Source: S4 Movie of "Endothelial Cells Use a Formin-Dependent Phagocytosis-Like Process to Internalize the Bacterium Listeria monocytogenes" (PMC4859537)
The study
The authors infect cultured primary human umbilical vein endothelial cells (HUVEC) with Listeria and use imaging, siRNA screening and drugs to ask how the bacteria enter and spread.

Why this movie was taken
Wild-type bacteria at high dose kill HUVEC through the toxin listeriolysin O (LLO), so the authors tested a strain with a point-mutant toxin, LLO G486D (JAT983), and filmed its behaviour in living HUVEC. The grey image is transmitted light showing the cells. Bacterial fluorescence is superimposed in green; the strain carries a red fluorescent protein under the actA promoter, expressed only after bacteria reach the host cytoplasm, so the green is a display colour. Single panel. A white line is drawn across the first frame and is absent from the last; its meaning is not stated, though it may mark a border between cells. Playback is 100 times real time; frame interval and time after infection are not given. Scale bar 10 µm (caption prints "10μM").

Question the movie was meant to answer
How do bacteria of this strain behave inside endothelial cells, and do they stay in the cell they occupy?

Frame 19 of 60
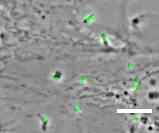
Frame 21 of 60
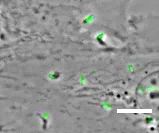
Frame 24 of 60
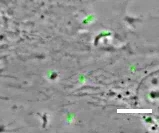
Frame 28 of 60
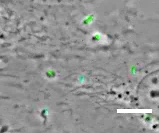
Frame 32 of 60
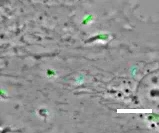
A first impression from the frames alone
Optical contrast may report compartment: confined bacteria are dark and haloed, runners are not, and the border bacterium changes class. Seen: beyond the border the bacterium has a very dark segment and strong halo while it bends and lingers (19-41). From about 43-48 the rod itself loses dark contrast and halo as it runs straight. The two pivoting structures keep halos, while fast cytosolic runners hardly show bodies. Inference: haloed bacteria are raised in protrusions or membrane compartments and faint ones lie in thin cytosol, so the change may date release. The slow mid-cell and nuclear-side bacteria lack halos, so slowness alone does not produce one.

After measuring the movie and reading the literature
Border bacterium loses its halo, ambiguously
One Listeria bacterium crossing between two cells looks dark and ringed by light at the border and then turns faint, but a few equally ringed bacteria run fast through the infected cell, so the look alone does not show which compartment a bacterium is in.

The tests that would settle this finding cannot be run: there is no membrane marker, z-stack or release reporter. What can be tested is whether the optical change is real and whether the proposed rule, haloed means confined and faint means cytosolic runner, holds.

The change is real, in one event. S1 Movie is the same recording without overlay. There the border bacterium has a weak halo in the donor (5 at frame 14), a strong one at the border (about 38 from frames 19 to 41) and a weak one afterwards (7 from frame 45). The step, at frame 43, is about three times the largest drift in four comparison tracks.

The rule is not supported. The two fastest runners in the S4 crop are faint as the first reader said. In the wider field, though, two hand-tracked runners have halos of 30 and 25, against about 23 for the two pivoting structures. An automatic census that favours dark rods found 3 of 10 fast bacteria at or above the pivot level and 7 below it, and gave a lower value for the second hand-tracked runner. So haloed runners exist but are a minority here. Fig 1A, a still of this recording, marks dark actin tails on bacteria described as moving in the cytoplasm. Whether the pivoting structures are enclosed was never shown.

Timing also separates the two events. The straight run begins at frame 37 at full halo; the halo falls about six frames later. Some bright signal belongs to the site, and some dark signal is a stalk or tail.

My preferred reading, at about even odds, is that contrast follows optical path: thickness, elevation and tail density, in uneven border material. Over 14 tracks halo follows darkness closely (rho 0.89). Results against it must be stated. Compared with that trend, the border bacterium has excess halo in 19 of 23 frames at the border and a deficit in all 16 frames afterwards, and its halo exceeds every runner and pivot measured. The bright site may add to this, but I have not separated the two. In S2, darkness varies with fluorescence sharpness, so focus may contribute.

Release from a protrusion or vacuole therefore stays open for this single bacterium, at about one in three. The authors caption the movie as a successful transfer. The nearest paper I opened follows Listeria's membranes directly with markers; what is left here is a label-free description of one event.

Verdict: observation partly confirmed, general rule not supported, dating of release untested.

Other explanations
Release from a protrusion or secondary vacuole (about 35%). For: entry across the drawn line with a stalk, bending in place (straightness 0.20 at 19-36), straight run (0.98 at 37-41), authors' arrow at frame 38 only, abrupt halo loss, excess halo beyond mass, remnant left behind. Against: halo outlasts run onset by about six frames; actA-driven RFP cannot show re-enclosure; haloed fast runners exist.

Focus change alone (about 10%). Whole-frame Laplacian variance is flat (121-128) and the bacterium's green-edge sharpness stays 0.28-0.34, but the overlay is display-processed, so a small height change is not excluded. In S2, halo hardly relates to fluorescence sharpness (rho -0.07) but darkness does (rho -0.39), which speaks for focus affecting darkness.

Overlay or display filtering as sole cause (about 5%). The change is present in S1 without overlay, and 4 of 4 comparison tracks show no such step.

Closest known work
PMC12421892 (opened, passages) is nearest: two-colour live membrane imaging of Listeria protrusion, vacuole and membrane disruption. Same process; it uses membrane markers in epithelial cells. Left as new here: only a label-free description of one event in HUVEC.
PMC6363384 (opened, passages): spread in MDCK cells; cites Robbins 1999 for about 45 min uptake and a division before motility resumes.
PMC9765609 (opened, passages): phase contrast used to place Pseudomonas in vacuoles from phase-clear regions, supported by CLEM. Same idea, other bacterium, vacuoles visible as clear regions.
Robbins 1999 itself was not found or read.

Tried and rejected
Phase in S4 itself (overlay masks the rods). Minimum darkness as main measure (clips). Pooled per-detection correlation (0.79) as evidence, because detections within a track are not independent; replaced by 14 track medians. Pooled S2 test: weak and compartments unlabelled. Absolute times: frame interval unknown.

